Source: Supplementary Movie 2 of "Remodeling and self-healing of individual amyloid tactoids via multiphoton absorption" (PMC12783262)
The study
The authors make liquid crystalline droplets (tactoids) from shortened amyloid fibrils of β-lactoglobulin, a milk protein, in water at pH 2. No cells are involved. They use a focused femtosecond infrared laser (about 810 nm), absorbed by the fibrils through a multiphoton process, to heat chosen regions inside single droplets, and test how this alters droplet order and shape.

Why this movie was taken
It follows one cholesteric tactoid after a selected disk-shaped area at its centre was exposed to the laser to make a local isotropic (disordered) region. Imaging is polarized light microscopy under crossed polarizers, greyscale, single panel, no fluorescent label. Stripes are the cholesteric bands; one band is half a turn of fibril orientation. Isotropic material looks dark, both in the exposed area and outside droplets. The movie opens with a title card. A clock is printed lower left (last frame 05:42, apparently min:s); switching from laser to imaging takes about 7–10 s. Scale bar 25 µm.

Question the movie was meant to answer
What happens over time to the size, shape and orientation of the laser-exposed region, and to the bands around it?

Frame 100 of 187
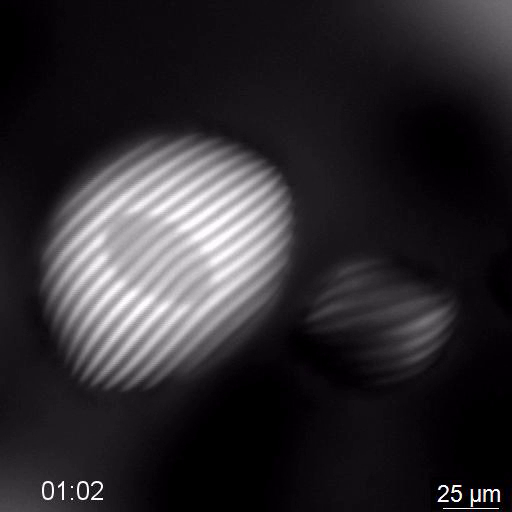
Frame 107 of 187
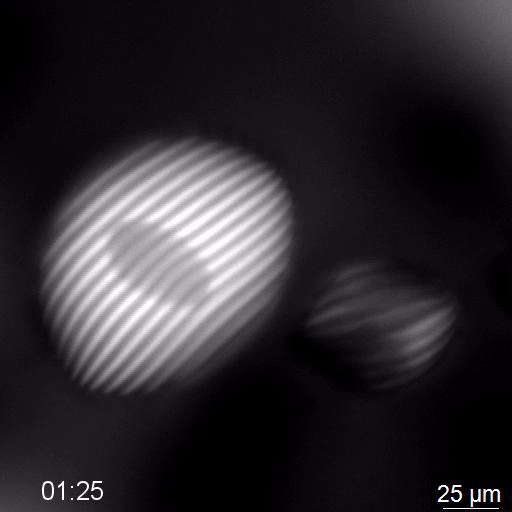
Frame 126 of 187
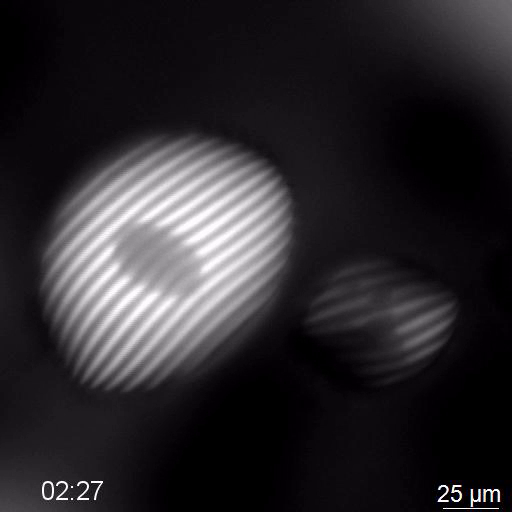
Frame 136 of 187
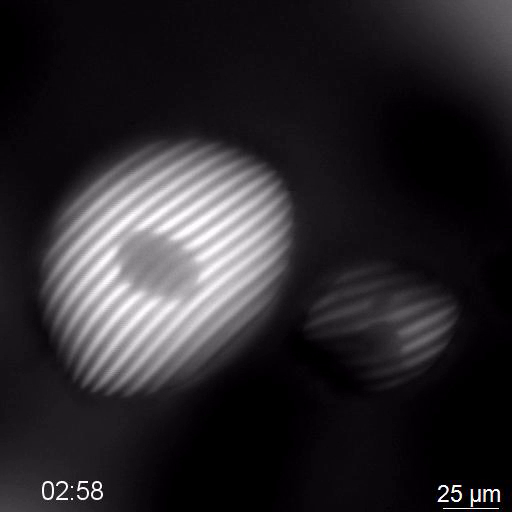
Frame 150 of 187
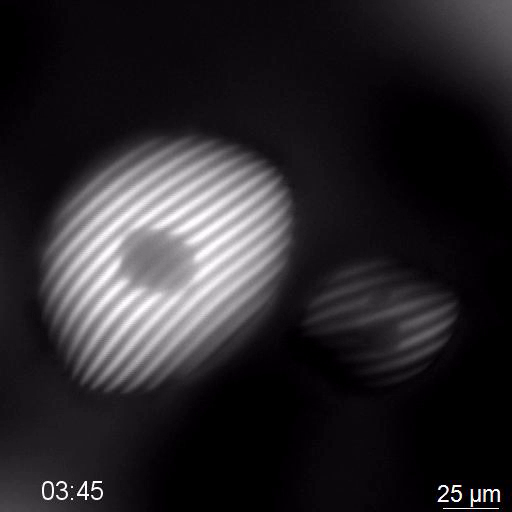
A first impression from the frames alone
The core gets darker as its footprint shrinks, suggesting a flat disk gathering into a compact body more than healing. Seen: the exposed area starts as a pale grey patch crossed by bands and ends small, sharp-edged and much darker than its surroundings. Reordering fibrils should brighten the core and strengthen its bands. Inference: the isotropic liquid thickens through the droplet's depth as it draws in laterally, so the apparent 'recovery' of area may be largely redistribution. Notes estimate that a final 30 by 25 by 25 µm body could match the volume of the 01:02 patch if that was about 8 µm thick. Late dimming of the whole field contributes to the raw darkening, so only the ratio to surroundings counts.

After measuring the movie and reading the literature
Melted disk thickens as it shrinks, perhaps
In one droplet, a laser-melted dark disk lost about 73% of its area while becoming much darker, which suggests that a large part of the apparent recovery is the melted liquid gathering into a thicker body, although its depth was never measured.

No side view or z-stack exists for this experiment, so thickness itself is untested. What follows concerns one droplet.

A thin disk of disordered liquid was written by laser inside a cholesteric droplet of amyloid fibrils. The paper follows its shrinking outline and treats this as recovery. The first reader noticed that the patch also darkens, which re-ordering fibrils should not cause.

The darkening is real. Between 101 and 210 s the surrounding stripes hold at 205-209 counts while the core drops from 170 to 132. It is not the whole story: in the first minute the core barely changes and the surround brightens, and after 220 s the image offset drifts. Corrected for that, the patch still ends at 0.61 of its surroundings, from 0.89.

If fibrils re-ordered from the rim at fixed thickness, missing light summed over the patch would fall with area, to about 0.27 of its start. A synthetic patch does this. In the movie, 72 combinations of display gamma, offset correction and background fit keep between 0.54 and 1.14. A held-out test favours the higher-order fits, which at one mask size keep 0.77-1.03 if the display is linear and 0.60-0.72 if it is gamma-encoded. So simple healing at constant thickness is disfavoured in every setting, but full conservation is not established: a real loss of up to about 45% is allowed. My earlier figure of 3% was one setting.

Stripes in the core fade from about 0.11 to 0.03 modulation, as expected if ordered layers near focus are displaced. Incomplete melting followed by further disordering would do the same. Movie 3, where order returns, brightens instead, but it is a deeper exposure and not a repeat; none of three other movies opened gives one.

Sizes are compatible with gathering: 5 µm depth gives about 12,000 µm³ at first, and a final spheroid about as deep as wide 11,300 µm³. The legend's 10 µm would imply about half healed.

The observation is confirmed; the interpretation is partly supported. Redistribution is probably a substantial part of the area loss; how much heals is open. The paper reports the negative-tactoid end state and shows the darker spot (Fig. 3b), but plots only lengths and area. Another droplet in Supp. Fig. 13 does heal within about 308 s, so this is no rule for all pockets. Rounding of amyloid tactoids is known (PMC9120485). The addition is a caution: projected area alone cannot measure healing here. A z-stack during relaxation would decide it.

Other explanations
A. Healing at constant thickness as the sole cause: about 5%. Predicts a product falling to about 0.27; lowest value found is 0.54, and the synthetic version gives 0.26.

B. Mixed, thickening plus roughly 20-45% healing: about 45% (part of the 75% above). Favoured by gamma, offset correction and the brightening of the droplet mean; not excluded.

C. Incomplete melting at first, then loss of residual order or delayed demixing: about 12%. Also darkens the core and removes stripes; would match the area loss only by coincidence; not excluded by one view.

D. Field dimming, offset or focus drift as the main cause: about 3%. Real late in the movie, but the ring is flat from 101 to 210 s while the core darkens.

E. Refraction or scattering at a curved interface, or bending of overlying bands, mimicking thickness: about 5% as main cause; not separable here.

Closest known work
Nearest opened: PMC9120485 (passages). Flow-stretched amyloid and cellulose tactoids relax in shape exponentially, partly set by viscosity x size / interfacial tension. Same physics of rounding; differs in being ordered droplets in isotropic fluid. Left as new: only the optical balance of shadow against area for a melted pocket inside a cholesteric, in one droplet.

PMC12783262 (source, opened): same droplet and area curve, read as recovery.

Abstract only: PMC7591495 (flow-deformed amyloid tactoids), PMC4995677 (isotropic droplet preceding a nematic droplet), PMC5007446 (isotropic core in a cholesteric shell), checks. Four of the five searches' results overlapped; none reported this balance.

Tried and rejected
My first draft said area x shadow is conserved within 3%; that held for one fit only and is withdrawn. Fit degrees 2-3 predict an ordered test annulus poorly but are still included in the quoted range. Ring-based segmentation failed before about 101 s. Global dimming: rejected for 101-210 s, accepted as part of the late fall. Constant-thickness healing alone: rejected. Movie 3 as a repeat: unsuitable, used only as a healing contrast of another, deeper exposure. The first reader's 8 µm patch at 62 s is compatible with 5 µm scaled by the shadow, but not verified.

